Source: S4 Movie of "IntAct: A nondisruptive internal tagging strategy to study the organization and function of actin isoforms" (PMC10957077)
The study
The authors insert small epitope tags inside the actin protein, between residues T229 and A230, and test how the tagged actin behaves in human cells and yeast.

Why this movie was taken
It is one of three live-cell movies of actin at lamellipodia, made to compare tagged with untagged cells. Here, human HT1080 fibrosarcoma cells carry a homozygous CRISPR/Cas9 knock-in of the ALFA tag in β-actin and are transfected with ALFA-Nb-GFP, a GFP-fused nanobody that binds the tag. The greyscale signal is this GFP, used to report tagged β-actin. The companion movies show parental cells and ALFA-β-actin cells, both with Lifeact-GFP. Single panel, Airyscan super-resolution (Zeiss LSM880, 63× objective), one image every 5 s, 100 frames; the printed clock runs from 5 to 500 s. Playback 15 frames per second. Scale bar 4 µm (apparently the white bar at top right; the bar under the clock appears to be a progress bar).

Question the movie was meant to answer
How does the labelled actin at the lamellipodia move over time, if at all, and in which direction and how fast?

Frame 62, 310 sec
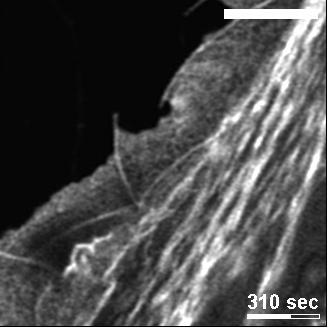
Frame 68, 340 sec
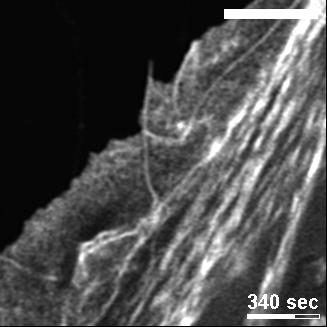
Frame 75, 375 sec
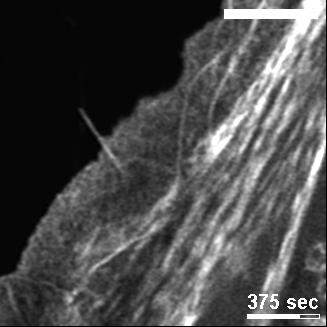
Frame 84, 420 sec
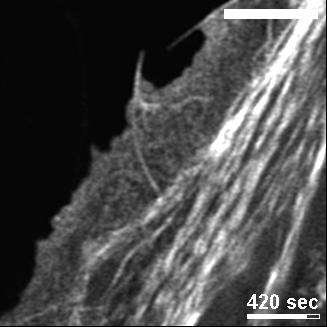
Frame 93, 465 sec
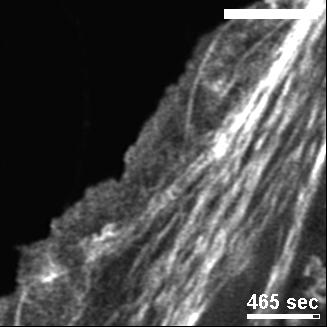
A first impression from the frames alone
Dense actin patches form where margins meet, and new filopodia appear about 15 s later. Seen: when the upper gap closes by 315 s, a bright patch marks the closure, and a new filopodium stands at that part of the edge by 330 s. When the lower lobe closes its notch by 455 s, a bright short rod appears. By 465 s it looks like a small star with radiating arms, and a filopodium leaves it at 470 s. A third closure, at 440-455 s, leaves bright foci but no clear filopodium, so this is two of three. Inference: colliding branched networks may concentrate filaments and bundlers into a filopodial seed. In other systems, convergence of branched filaments into radial precursors is a known route to filopodia. The alternatives are an oblique root already present in the patch, or a thicker ruffle.

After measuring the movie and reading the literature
Actin brightens where cell-edge notches close
In one moving cell, actin brightened at seven of nine places where a notch in the cell edge closed, but a new spike followed within about 15 seconds at only two of them, which is no more than chance would give.

Tests first. The claim that colliding margins seed filopodia needs births to be commoner near closures, patches to precede births, and the bundle to be absent before contact. The first two gave no support and the third failed; a fascin or VASP marker and more cells were not available.

The front of this cell is restless. Folds run along it, often with a filopodium at their side, and notches are pinched shut. The two sequences the reader saw are real. At the upper notch actin rises from about 139 to 249 grey levels between 305 and 315 s, over lamellipodium near 115, and a filopodium stands with its base at the patch by 330 s. At the lower notch it rises from 116 to 220 between 450 and 455 s, becomes a rod and then a star, and a filopodium leaves it at 470 s. A third closure, at 425-430 s, leaves a seam and foci only. The patches drift inward at about 2.2 µm/min, like the flow the paper plots.

I then scored nine closures and ten births by eye in this one cell. Actin brightened more than at three quarters of matched edge sites in 7 of 9 closures (p = 0.005, indicative because sites were hand-picked); two did not brighten. A clear new filopodium followed only 2 of 9. Two of ten births near closures is what chance gives (P 0.13-0.47), and births in general were not preceded by a brighter spot (p = 0.37, or 0.74 without the two index cases). An earlier count that included a weak third birth reached 0.02 in one window out of four; I do not rely on it.

Nor were the margins bare. A drifting filopodium flanked the upper notch, and a dim bundle already spanned the lower one before it closed. So the patch may be partly the landing of an old tip, or a double layer of sheet; neither is separable here.

I conclude that closing notches in this cell brighten, and that filopodia are born along the edge regardless. Cause, composition and thickness are untested. With so few events a modest seeding effect is not excluded.

The companion movies have no clean collisions, so they neither repeat nor refute this. The source paper uses the movie only for flow speed; Fig 4 stops at 50 s, and S8, S9 and the reviewer files add nothing on this. Drift and collision of filopodia are known (PMC7296148), as are aster-to-star bundles in vitro (PMC2538570). What remains new is small: local brightening when a cell's own margins meet.

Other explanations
1. Collision seeds a new filopodium (the reader's view), about 0.12. For: 2 of 9 closures, shared base, star. Against: 2 of 10 births is within chance (P 0.13-0.47), births are not generally preceded by a patch (p = 0.37), and an older bundle was present before the margins met, which is one of the reader's own refuting conditions.
2. The tip of the older filopodium or bundle lands on the margin, makes the patch, and regrows or branches, about 0.12. For: the arch at f90 ends where the patch appears at f91; rod and bundle look continuous at f92; in S3 a filopodium regrows from a node in an existing bundle. Against: at f62 the upper patch is at the inner pocket wall, about 15 px from the tip.
3. The upper filopodium is the condensed side of a lobe travelling along the edge. For: the lobe's left side moves x about 146, 158, 167 over f64-66 and the filopodium sits on it. Against: no dense line there at f65. Compatible with the main explanation.
4. The patch is a fold or double layer, not denser actin. Not excluded: one focal plane, no volume marker. Compatible with the main explanation.
5. Clipping, bleaching or splice: rejected as the cause.

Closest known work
Nearest: PMC7296148 (opened by passages). Filopodial bundles drift along fibroblast lamellipodia, collide, zip from the tips, fuse and protrude; it also summarises Svitkina 2003 convergent elongation. Same: lateral drift, collision, bundle at a margin. Differs: bundle-to-bundle fusion, not a notch closing with a patch.
PMC2538570 (opened by passages): in vitro Arp2/3 asters become stars with fascin bundles. Same: dense patch, star, bundle. Differs: purified proteins.
PMC4381785 (opened by passages): actin patches precede 89% of exploratory dendritic filopodia. Same: patch first. Differs: neurons, no margin contact; in this movie births in general were not preceded by patches.
Search abstracts only: PMC2229861, PMC5651867. PMC2172658, tried as Svitkina 2003, is not in the open collection.
What is left as new: only the brightening at closing notches of a cell's own edge, in one cell; searches 27, 28 and 31 found no matching report.

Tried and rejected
Against the seeding reading: 2 of 10 births near 9 closures, P 0.13-0.47; pre-birth contrast p = 0.37, and 0.74 without the index events; individual births at the 1st to 48th percentile in 5 of 10 (f10 at the 1st percentile may reflect base coordinates outside the scored area).
Against the brightening reading: closures f71 (6th percentile) and f90 top right (32nd) did not brighten; patch brightness itself is only about the 94th-98th percentile of edge sites or 38th-97th in the second control, so patches are not unique.
For seeding but fragile: counting the weak f7 spike gives 3 of 10 and P as low as 0.02 in one of four windows; not kept.
Ambiguous and not counted as following a closure: shallow concavity filled f17-19, spots f22-23, filopodium f27-30, displaced and 40-55 s later.
The automatic detector broke up pockets and mixed in dim lifted sheet, so closures and births were listed by eye, after the finding was known. The same detector in S2 and S3 gave small or lifted pockets only, so absence there is weak evidence.

